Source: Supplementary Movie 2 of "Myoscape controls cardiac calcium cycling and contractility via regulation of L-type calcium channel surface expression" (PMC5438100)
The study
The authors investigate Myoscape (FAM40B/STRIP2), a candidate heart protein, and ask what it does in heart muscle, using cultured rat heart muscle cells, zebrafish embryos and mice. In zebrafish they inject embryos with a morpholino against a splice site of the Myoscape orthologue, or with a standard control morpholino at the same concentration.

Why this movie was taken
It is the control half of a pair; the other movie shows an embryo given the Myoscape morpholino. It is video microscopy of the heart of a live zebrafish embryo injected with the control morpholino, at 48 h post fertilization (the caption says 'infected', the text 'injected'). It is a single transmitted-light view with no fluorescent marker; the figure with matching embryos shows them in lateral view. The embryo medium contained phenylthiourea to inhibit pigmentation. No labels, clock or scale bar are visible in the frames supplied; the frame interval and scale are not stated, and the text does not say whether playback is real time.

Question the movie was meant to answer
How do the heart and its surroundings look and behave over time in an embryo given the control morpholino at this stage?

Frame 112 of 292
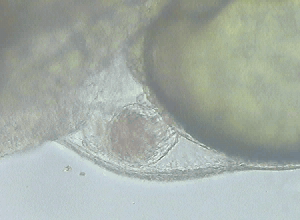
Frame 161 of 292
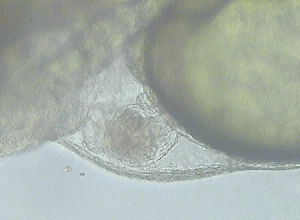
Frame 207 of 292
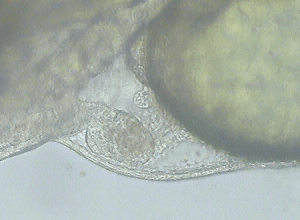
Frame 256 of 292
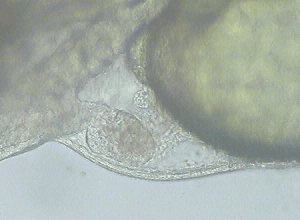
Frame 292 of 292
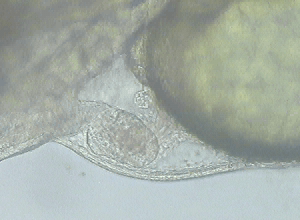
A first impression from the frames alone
Filling heart repeatedly closes the gap to a candidate proepicardial cluster. In the frames, the cluster stays almost still while the upper heart wall comes up to it or nearly touches it at full filling (frames 100, 112 and 125 in the first focal plane; 225, 250 and 275 in the second). A clear fluid gap reopens when the wall falls back (frames 109, 134, 233, 258). It is established that epicardial precursors move from the pericardial wall to the heart, and that heartbeat-driven pericardial flow or direct contact has been proposed to help. If this is proepicardium, each beat could offer it a brief contact or shear stimulus at about 48 h, which would be early. The cluster's identity and true contact in depth are inferred; a single view cannot separate touching from overlap.

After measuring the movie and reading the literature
Filling heart nears a likely epicardial precursor cluster
In one control zebrafish embryo, a small ball of cells on the wall around the heart, probably the source of the heart's outer layer, is nudged on all 22 beats measured and the filling heart comes close to it on 21 of 22, but the movie cannot show whether they touch.

Three tests could not be run: a marker for the cells, depth imaging for contact, and any measure of effect. What follows is motion in projection in one embryo.

The outer layer of the zebrafish heart, the epicardium, comes from small cell clusters on the surrounding pericardial wall. A round cluster about 17 pixels wide is clear on that wall beside the yolk, in both focal planes of this control movie. I removed the repeated frames, about one in six, and sorted the rest by phase of the beat.

The heart edge comes nearer in 21 of 22 beats measured: 12 of 13 in the first plane and 9 of 9 in the second. In the second plane, where both outlines are sharp, the gap falls from about 10 pixels to about 2. In the first it never falls below about 3. Closing of the gap is thus confirmed as close approach; touching is not shown, and the remaining gap counts somewhat against it.

The first description needs correcting in two ways. The cluster is not almost still: it shifts about 3 pixels, a fifth of its width, in 22 of 22 beats, while a yolk patch moves half a pixel at most. And frames 100 and 112 are earlier than full ventricular filling. A claim in my own draft, that the first-plane gap has reopened when the ventricle is full, failed the automatic measurement and is withdrawn. The shift peaks before the closest approach in 15 of 22 beats and in the same phase bin in 7. I infer that the heart tugs the pericardial wall or displaces fluid; a push by the ventricle is less likely but not excluded.

Site and appearance fit the proepicardium near the atrioventricular canal, but this is inferred. The source paper does not report it in the passages searched, in Fig. 3 or in Supplementary Fig. 6. The only other movie, a morphant, cannot test it.

The nearest paper opened, PMC4048602, shows by live brightfield imaging the proepicardium at this site from 50 h and bridging to the ventricle at 72 h, with heartbeat needed for transfer but not for cluster formation. Others put visible clusters a few hours later, so a labelled 48 h is slightly early at most, and exact staging is unknown. What is left as new is a per-beat measurement of gap and shift in one embryo, before a bridge is visible. It is a modest detail of a known process; cause and consequence are untested.

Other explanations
1. Nearness in projection only, with separation in depth: about 75% including a thin fluid film; two sharp outlines together in the second plane suggest similar depth but do not prove contact. 2. The cluster is another structure (blood-cell clump, venous-inflow fold, debris): about 20%; stable attachment and texture argue against. 3. The ventricle pushes the cluster: about 20%; weakened because the shift leads the smallest gap in 15 of 22 beats, not excluded in the 7 ties. 4. Displaced pericardial fluid moves it: about 30%, not separable from wall tugging. 5. Video artefact: argued against; yolk patch moves at most 0.5 px, repeats removed, both planes agree.

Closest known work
Nearest: PMC4048602 (opened). Same: live brightfield and video of zebrafish, proepicardium on the pericardial wall near the atrioventricular junction, seen from 50 h, close to the heart; heartbeat needed for transfer, not for cluster formation. Differs: bridge to the ventricle at 72 h, whereas here there is an intermittent gap at a labelled 48 h; no gap or shift through the beat in the passages read. Left as new: only that per-beat measurement, in one embryo. PMC6633599 (opened): clusters at atrioventricular canal and venous pole, not yet visible at ~52 h, form without heartbeat but misplaced. PMC4050495 (opened) and PMC6463056 (opened): reviews; release by heartbeat-driven fluid at 60-72 h, direct contact for a minor arterial-pole pool. PMC4164227 (opened): less close. PMC7754311: abstract only. Peralta 2013 not read.

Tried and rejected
Frames 100/112 as full ventricular filling (rejected). Cluster as a fixed reference (rejected). First tracking template with surrounding fluid, replaced by a tighter one. Patches along the featureless yolk edge, which jumped along it. My own draft claim that the first-plane gap reopens at phases 3-4 (withdrawn). A fixed order of shift then approach (narrowed to 15 of 22). Morphant as negative control (anatomy too altered). Micrometres and seconds not attempted: scale and playback rate are not stated.

